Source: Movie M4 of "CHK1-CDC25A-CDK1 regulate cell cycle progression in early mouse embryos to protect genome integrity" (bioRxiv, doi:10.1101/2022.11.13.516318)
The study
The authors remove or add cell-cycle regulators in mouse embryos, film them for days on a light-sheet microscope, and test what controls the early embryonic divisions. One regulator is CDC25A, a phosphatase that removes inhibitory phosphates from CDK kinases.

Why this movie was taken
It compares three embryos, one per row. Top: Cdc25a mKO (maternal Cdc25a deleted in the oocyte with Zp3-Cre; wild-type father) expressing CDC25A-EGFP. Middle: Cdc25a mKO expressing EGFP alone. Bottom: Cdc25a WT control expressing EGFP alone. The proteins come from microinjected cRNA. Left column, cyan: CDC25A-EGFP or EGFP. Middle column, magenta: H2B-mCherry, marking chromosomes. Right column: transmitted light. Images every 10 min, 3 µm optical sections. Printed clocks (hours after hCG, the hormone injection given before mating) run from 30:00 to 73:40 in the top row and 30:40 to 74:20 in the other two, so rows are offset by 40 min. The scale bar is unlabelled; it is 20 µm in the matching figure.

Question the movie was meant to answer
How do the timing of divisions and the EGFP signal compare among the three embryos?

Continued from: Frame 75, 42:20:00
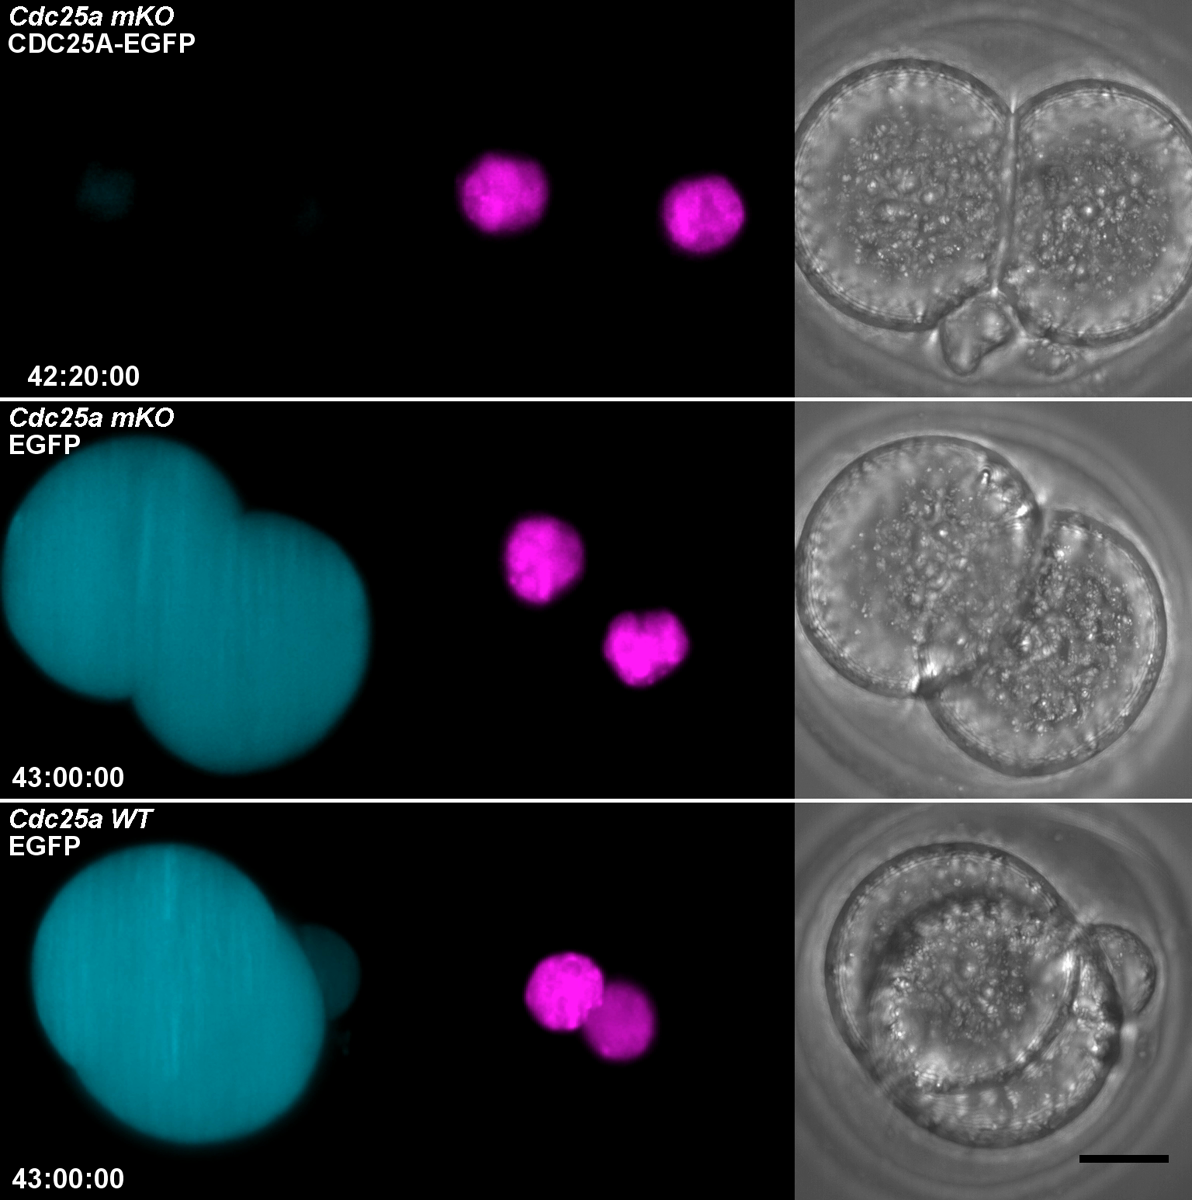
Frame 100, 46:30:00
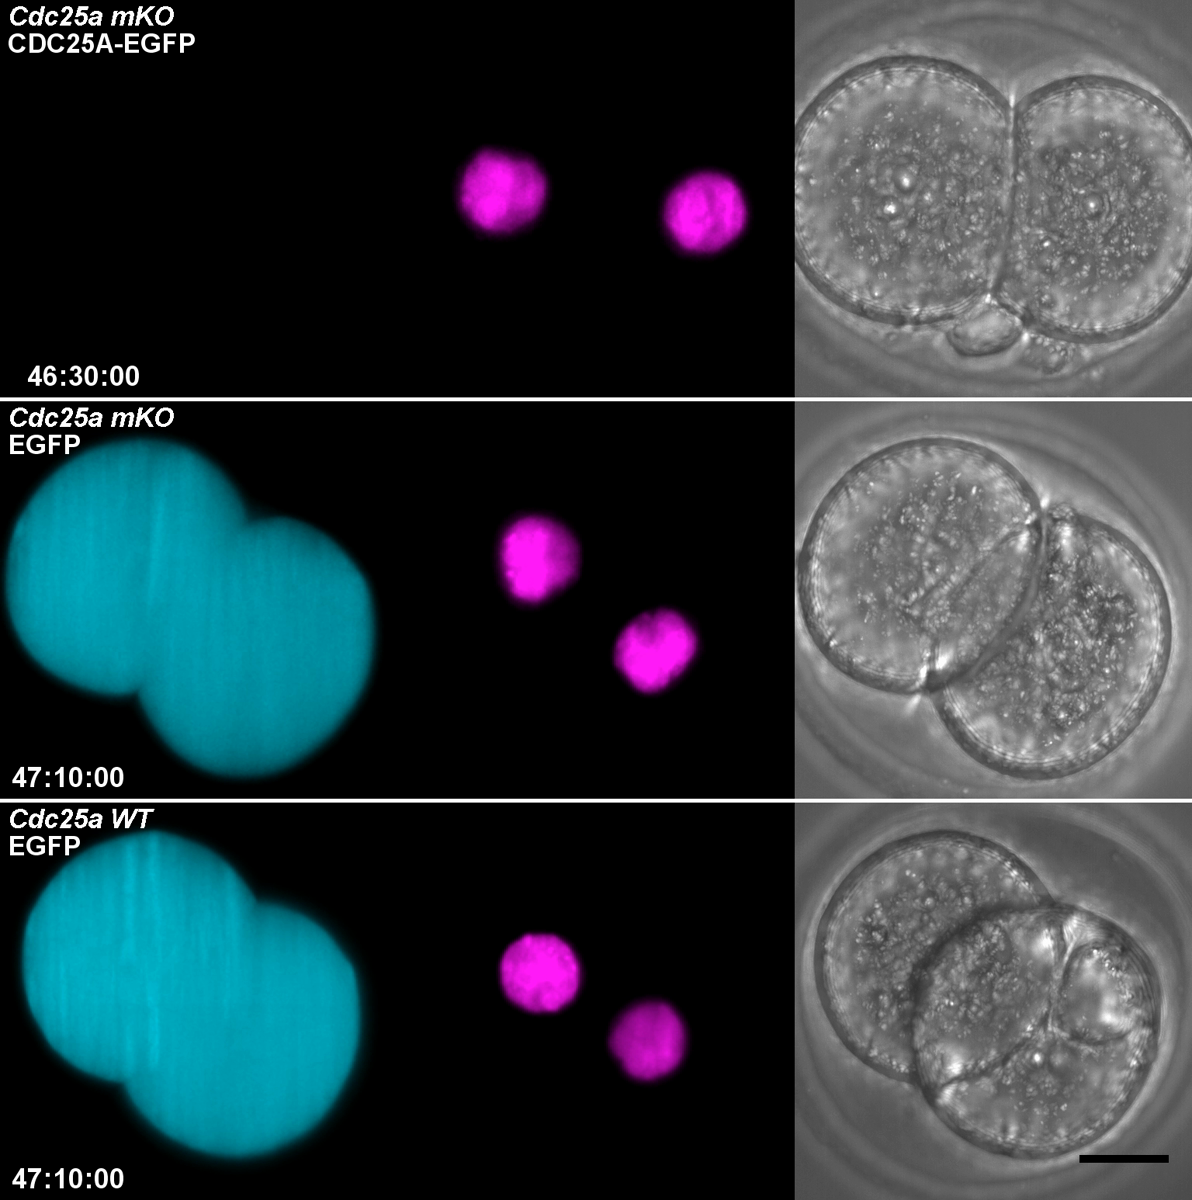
All three embryos stay in two-cell interphase. Each blastomere keeps a single decondensed nucleus of nearly constant size, with no chromosome condensation, so the mKO embryos still cannot be called delayed relative to WT. This wait fits the long G2 described earlier, with CDK1 presumably still held inactive, although H2B-mCherry does not report CDK1 activity. The WT embryo turned, separating its overlapping nuclei in view and bringing the polar body over a blastomere; neither is nuclear migration.

CDC25A-EGFP's second fade runs to completion: its nuclear trace drops below detection by about 43:00 in one blastomere and 44:10 in the other, and has not returned. H2B-mCherry remains strong in the same nuclei, and untagged EGFP still rises modestly in the other embryos, so degradation now probably outpaces whatever synthesis remains, or the fusion's cRNA is exhausted. Any rescue at the second mitosis would therefore have to come from undetectable residual protein, renewed accumulation or an earlier effect. Paternal *Cdc25a* expression could also contribute in both mKO embryos.

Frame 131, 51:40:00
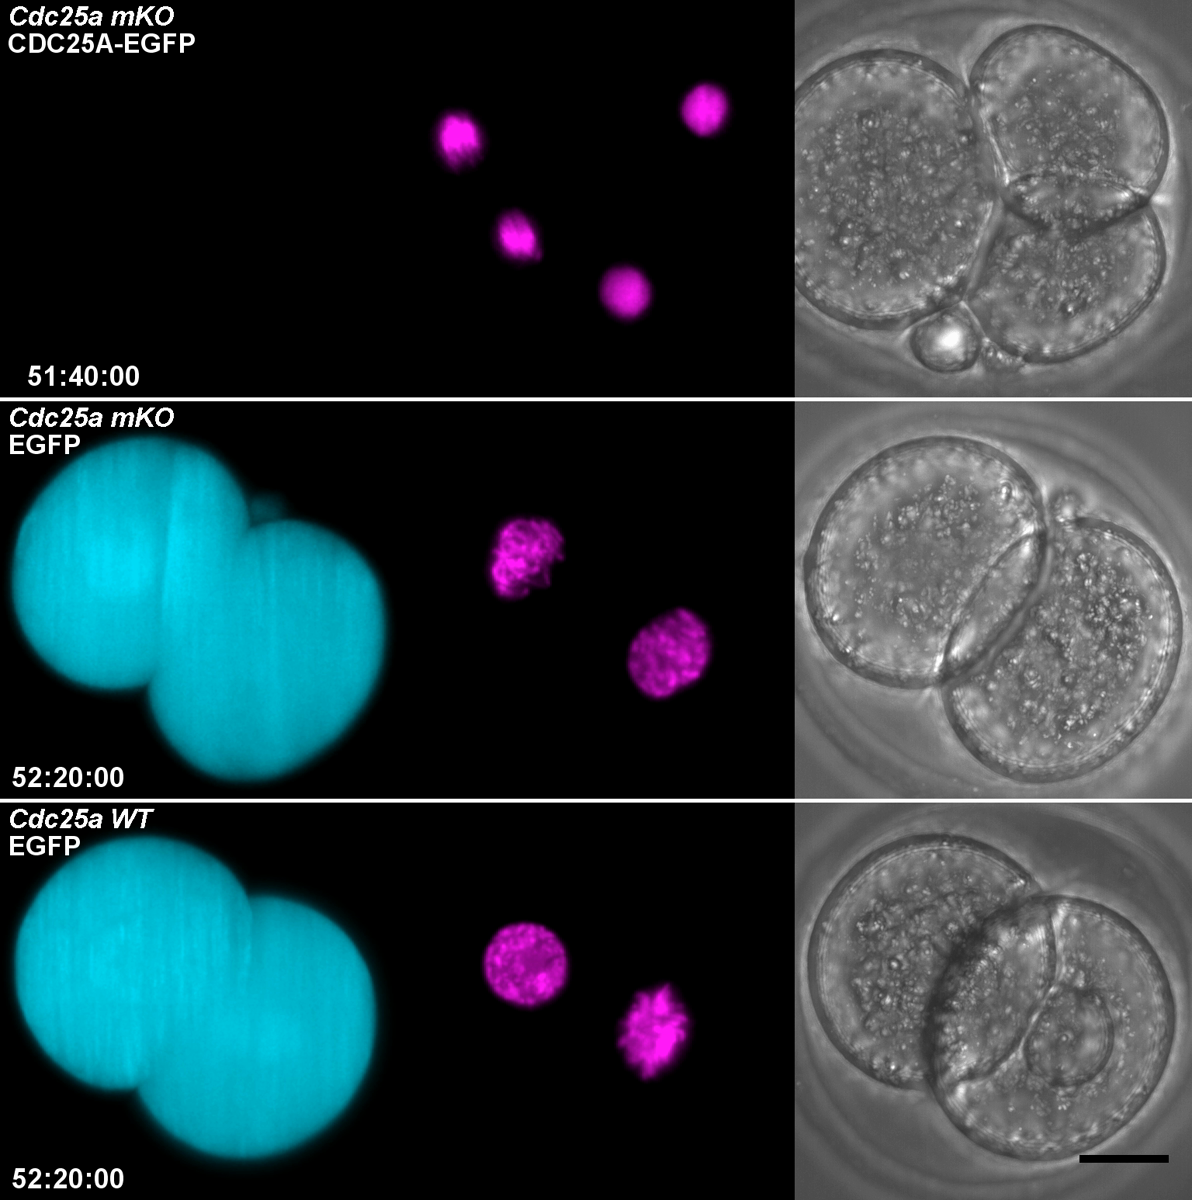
The long two-cell G2 ends and the embryos enter the second mitosis within about two hours of each other, so neither mKO embryo is blocked here. In the CDC25A-EGFP mKO, one blastomere's chromatin becomes threaded from 50:10, reaches prometaphase by 50:40 and segregates by 51:20; by 51:40 it has cleaved into two cells with compact daughter nuclei. Its sister, condensed by 51:10, has separated its chromosomes into anaphase but not yet cleaved. Each other embryo, at 52:20, pairs a prometaphase blastomere with one that has patchy, probably prophase chromatin inside a rounded nucleus. Such asynchrony between sisters is common.

Prometaphase first appears by 51:30 in WT and 52:20 in the EGFP-only mKO. Measured from first anaphase, that is about 16.7 h in WT, 18.5 h in the EGFP-only mKO and 19.3 h in the CDC25A-EGFP mKO. Losing maternal CDC25A may therefore lengthen this interphase modestly, as expected if it helps switch on CDK1, but single embryos cannot establish that, and the fusion protein has not restored WT timing. CDC25A-EGFP stays undetectable through M-phase entry, so visible fusion protein is not needed; paternal CDC25A or CDC25B probably activates CDK1.

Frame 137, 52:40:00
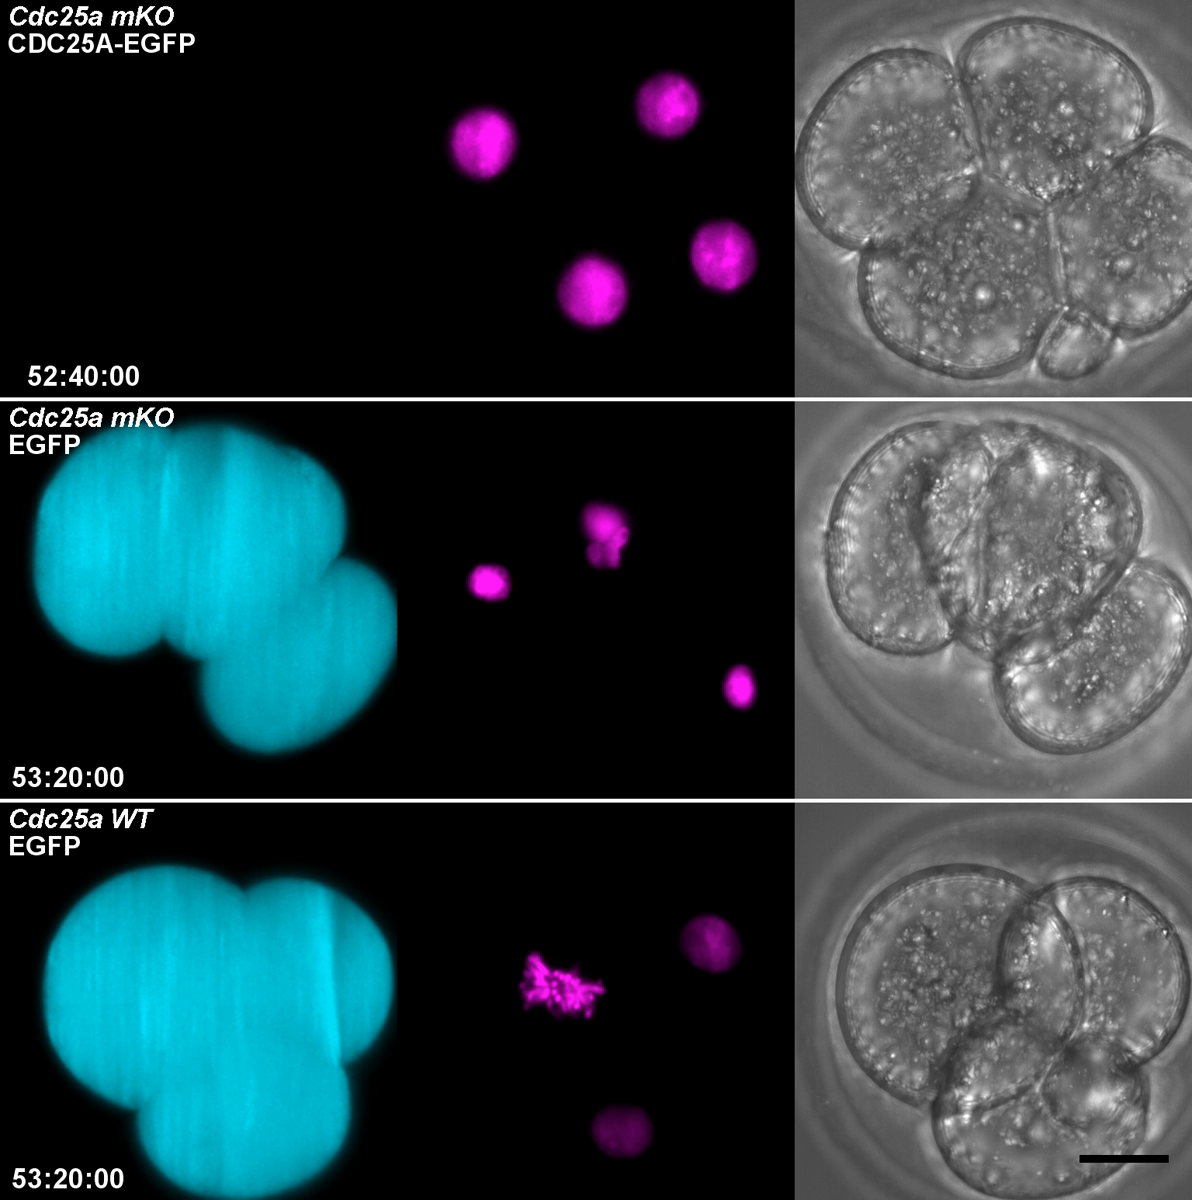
The second mitosis is finishing in both mKO embryos but only half done in WT. In the CDC25A-EGFP mKO, the second blastomere cleaved by about 52:00, and all four cells now hold round, enlarging interphase nuclei. No CDC25A-EGFP returns to them, unlike after the first mitosis, so dispersal in M phase cannot explain its absence; its cRNA is probably spent.

In the EGFP-only mKO, the blastomere that lagged in prophase caught up, condensing by 52:30, forming a metaphase plate by 52:50 and early anaphase sets by 53:00. Its sister separated by 53:10 and both have cleaved, with two daughter sets overlapping in this view. M phase therefore proceeds without maternal CDC25A.

In WT, one blastomere, condensed since 51:30, separated its chromosomes by 52:30 and cleaved. The other left prophase by 52:40 but is still in M phase, its chromosomes unseparated. Both WT blastomeres entered M phase 16.7–17.8 h after first anaphase, against 18.5–18.7 h in the EGFP-only mKO and 19.3–19.8 h in the CDC25A-EGFP mKO. Later entry in every mKO cell fits a modest role for maternal CDC25A here, although sisters are not independent and each condition has one embryo.

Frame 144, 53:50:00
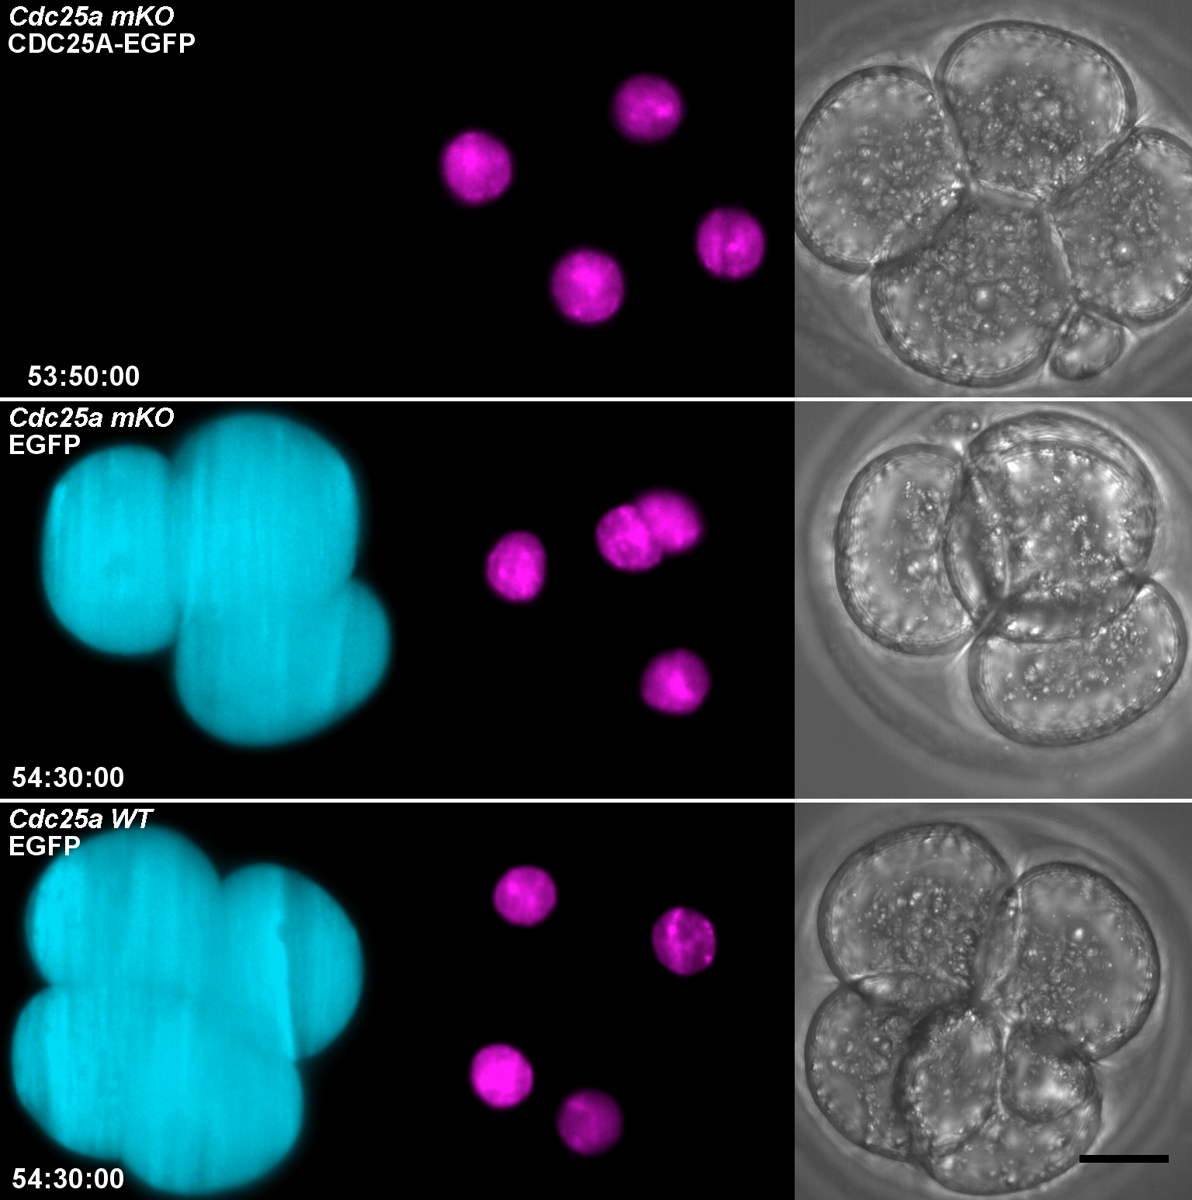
The WT embryo completes its second mitosis, so all three embryos are now in four-cell interphase. Its slow blastomere was still gathering condensed chromosomes at 53:40. By 53:50 it had separated them into two sets and by 54:00 it had cleaved, and by 54:30 both daughters have round, swelling nuclei. Once its chromosomes were ready, probably when the spindle checkpoint was satisfied, APC/C would have triggered separation and exit within 20 minutes. The older WT sister nuclei dim and recover during this step, probably from display scaling.

This cell took about 19 h between first and second anaphase, close to the EGFP-only mKO cells (19.2–19.3 h), and its sister about 17.7 h. Part of its delay lies inside mitosis, where it stayed condensed for some 70 minutes against 30–50 in the mKO cells, so anaphase timing understates the earlier M-phase entry in WT. With one embryo per condition, a longer interphase after maternal CDC25A loss remains a suggestion.

The EGFP-only mKO nuclei have rounded and decondensed. CDC25A-EGFP remains absent more than two hours after anaphase, past the point when it peaked in the first cycle, strengthening the case that its cRNA is spent.

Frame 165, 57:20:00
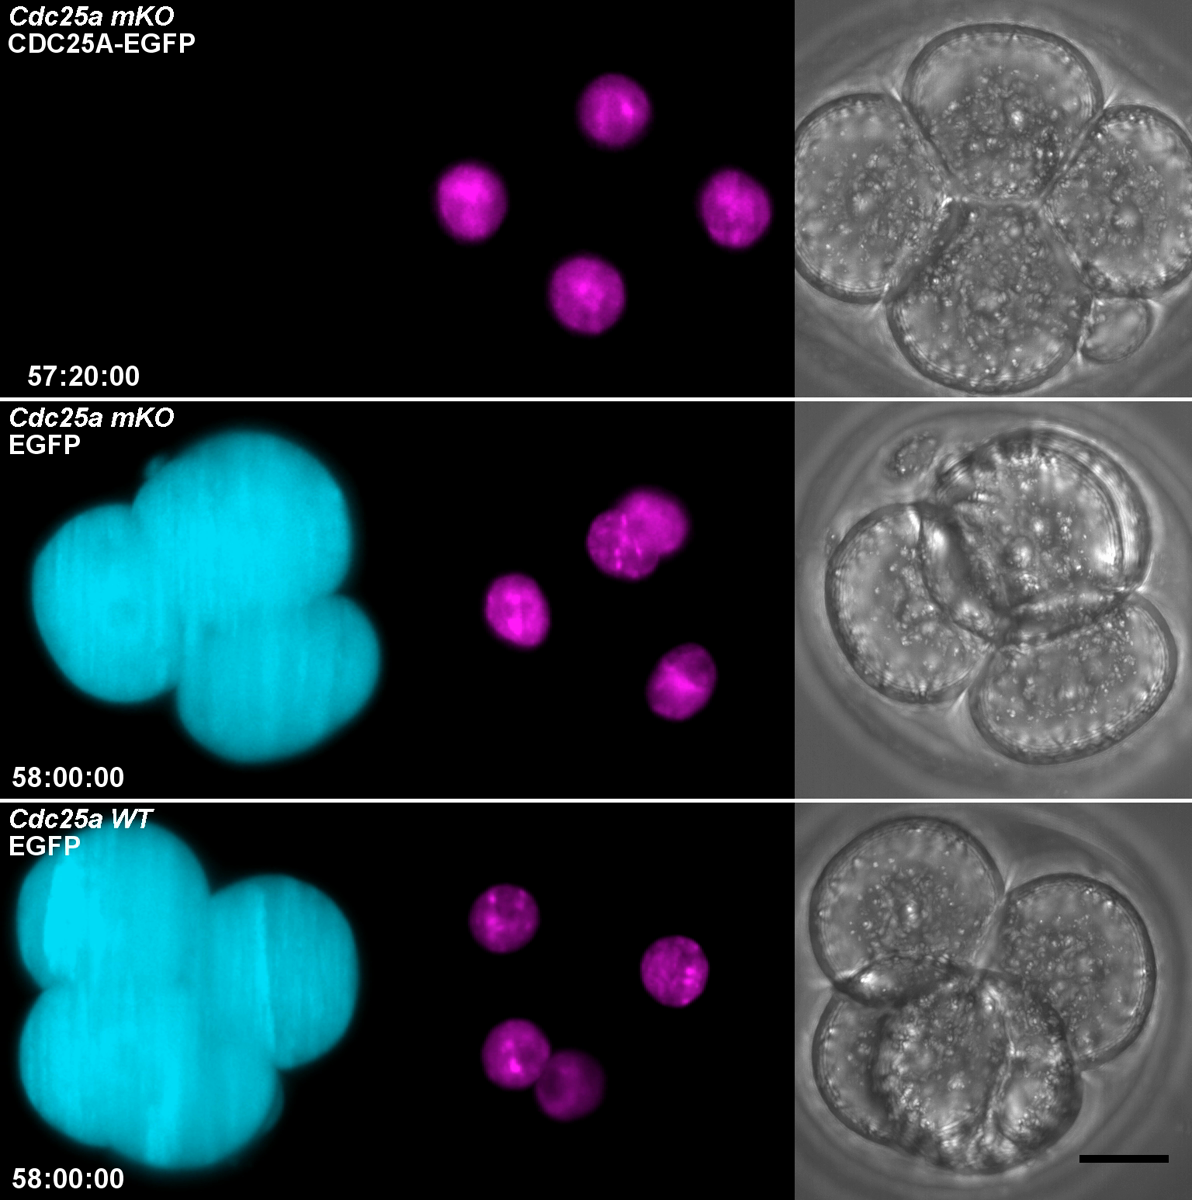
All three embryos remain in interphase of the four-cell stage. Each blastomere keeps one decondensed nucleus, and none shows prophase threads or a mitotic figure. The WT nuclei, the last to form, swell slightly, and their H2B-mCherry becomes dimmer and more punctate. This fits chromatin unfolding into a larger volume and regrouping into foci, probably heterochromatin around developing nucleoli. The foci are scattered within smooth nuclear outlines and persist without compaction, so they are not early condensation.

By 57:20/58:00, 5.7–6 h have passed since second anaphase in the CDC25A-EGFP mKO, 5 h in the EGFP-only mKO and 4–5.5 h in WT. Other work puts this cycle near 10–12 h, so this wait is expected and says nothing yet about a delay. CDC25A-EGFP is still absent, so any rescue of the third division would have to come from undetectable protein or an earlier effect. Untagged EGFP levels off around 55–56 h and now holds roughly steady, suggesting its synthesis no longer clearly outpaces loss, though near-saturated display could hide a small rise.

